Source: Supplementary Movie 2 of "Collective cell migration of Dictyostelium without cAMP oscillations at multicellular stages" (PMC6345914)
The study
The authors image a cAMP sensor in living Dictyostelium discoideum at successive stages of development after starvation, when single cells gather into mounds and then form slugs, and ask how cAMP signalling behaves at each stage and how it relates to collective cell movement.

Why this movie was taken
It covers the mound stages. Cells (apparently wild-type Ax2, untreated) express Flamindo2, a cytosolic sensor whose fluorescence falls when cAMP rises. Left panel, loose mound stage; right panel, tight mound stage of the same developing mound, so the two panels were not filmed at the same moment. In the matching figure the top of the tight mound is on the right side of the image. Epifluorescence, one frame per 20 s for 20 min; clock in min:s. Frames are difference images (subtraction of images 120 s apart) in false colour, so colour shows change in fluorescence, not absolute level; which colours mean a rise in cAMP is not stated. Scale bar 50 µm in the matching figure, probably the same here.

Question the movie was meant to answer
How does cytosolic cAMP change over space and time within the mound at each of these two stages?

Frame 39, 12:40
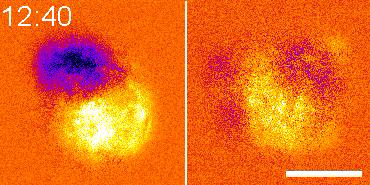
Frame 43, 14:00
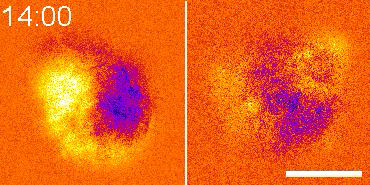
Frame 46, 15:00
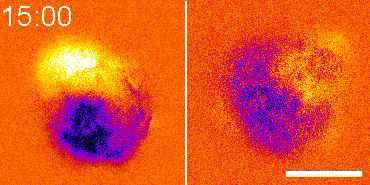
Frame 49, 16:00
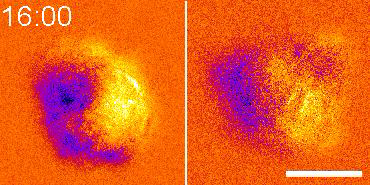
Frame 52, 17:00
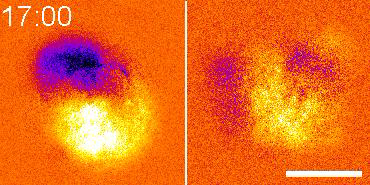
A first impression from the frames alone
Cells near the top lose their signal first while the cells that follow them keep swinging. In the frames, patches near the top change strongly in the first cycles (02:40, 04:20) but are weak and patchy from about 12:40 and hard to read at 18:20-20:00, while the middle and base still form bold bands. Falling drive in a source should weaken or stop the waves it sends, yet followers hardly change. Either a small signal is enough to trigger excitable followers, or the source has moved elsewhere, for example deeper in the heap. It may also be an early, spatially ordered step toward the end of oscillation as the tip forms. Focus loss or thinning at the top is the main competitor.

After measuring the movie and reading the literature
A mound's cAMP rhythm fades first near top
In one slime-mould mound filmed for 20 minutes, the cAMP rhythm near the top, where each wave is first seen, shrinks by roughly three quarters while the rear loses only about a fifth, though a single blurred view cannot prove that the cells themselves went quiet.

A Dictyostelium mound becomes a slug by growing a tip, and around then its cAMP waves die out. Do they stop everywhere together, or in one place first? In this single tight mound they fade first near the top, where each wave is first seen. No cAMP-insensitive reference, depth imaging or cell tracking exists for this film, so why they fade cannot be settled.

Decoding the colours and fitting each ~260 s cycle gives a fixed top region of 24, 24, 15.5, 10 and 7.4 units while a fixed middle region holds near 50. The trend survives nine placements and a second decoding. But the mound drifts about 9 µm. In regions that move with it the loss is graded: top -78%, next -63%, middle -47%, rear -22%. So the first reader was right about the top and only partly right that followers hardly change. The top still leads in 5 of 5 windows, though its rhythm becomes less clean.

Lost light is a weak explanation. Image grain, a rough brightness meter, changes by -19% to +24% at the top depending on method, far less than the swing, and fluorescence builds up there. The meter is imperfect: its control at the base depends on the decoding. Fine texture falls 20% at the top, so mild defocus is possible. Phase coherence also falls, so some disorder cannot be excluded.

Depth is the main rival. A thickening top could stack cells at different wave phases and cancel the swing. It would need about 56-59 µm of mixed depth, comparable with the mound's width. The top's phase does not become later, which argues against it but does not exclude it. Quiet cells moving in are also possible.

Generality is not supported. In Movie 4 a lone mound fades evenly in all quadrants. In Movie 9 a mound fades before its stream, but its early hole is a spiral core. So 0 of 2 other movies repeat the order clearly.

The paper reports that waves vanish as the tip forms and persist in a rear stream, and infers synchronous loss from five cells. Its figure of this mound ends at 240 s; its plots of tight-mound cells give no positions. Singer et al. see waves starting in slug tips, so lasting tip silence is contested. What is left as new is a graded, top-first fade in one mound, a refinement of known wave loss. That weak leaders suffice to drive followers is inference.

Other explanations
1) Depth mixing as the top rises or thickens, so different wave phases cancel in one pixel (about 30%). For: epifluorescence, fluorescence gain at the apex. From the in-plane wavelength of ~75-80 µm, a fall to 0.31 needs ~56-59 µm of mixed depth, comparable with the mound's own ~70 µm width, so it is possible. Against (inference): mixing with followers should delay the top, but its outermost point does not become later.
2) Quiet cells arriving by sorting or the 9 µm drift, rather than resident cells going silent (about 12% alone). Drift alone is disfavoured: the fade is larger, -78%, in regions moving with the outline. Cell exchange is untested.
3) Lost light, thinning or focus (about 8%): see grain, integrated change and texture above.
4) Desynchrony: the absolute non-periodic residual does not rise (3.3 to 3.0), but coherence falls, so partial desynchrony or disorder unresolved in depth is not excluded.
5) Source moved: in plane the top still leads; depth untested.
6) Spiral core or faster rhythm: no winding found, and no hidden peak in a 100-340 s scan. The scan is blind near 120 s, which the subtraction removes.

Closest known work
PMC6345914 (source, opened) is nearest: same loss of oscillation during tip formation, and waves persisting in a rear stream. It differs in inferring synchronous loss and giving no regional order within a mound. Left as new: a top-to-rear amplitude gradient developing within one tight mound.
PMC6478855 (opened, passages plus 12,000 characters): FRET cAMP waves persist and originate in slug tips, sometimes more prominent just behind the tip; a prestalk-driven sensor still oscillates; complex mound changes are mentioned without regional amplitude in what I read. It speaks against permanent tip silence.
PMC9300675 (passages): calcium waves vanish at mound elongation; tissue thickening is named as an artefact of whole-mound brightness.
PMC10027319 (passages): spiral wave control in aggregation.
PMC12711200 (passages): adenosine, ammonia and tip formation; a possible mechanism only.
PMC6410881 was unavailable.

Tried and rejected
Display scaling: background steady at 134-137, under 0.6% of pixels saturated, scale bar included. Decoding error: colour match is imperfect (mean distance 18.6), so repeated with luminance, whose map is not fully monotone; same trend. Drift: found (9 µm) and corrected, fade remains. My first claim that the middle keeps full strength: dropped, since it holds only for a fixed region. Movie 9 hole as a replicate: rejected, spiral core. Steady basal spread: not kept, partial recovery in the last window. Literature searches gave no regional account.

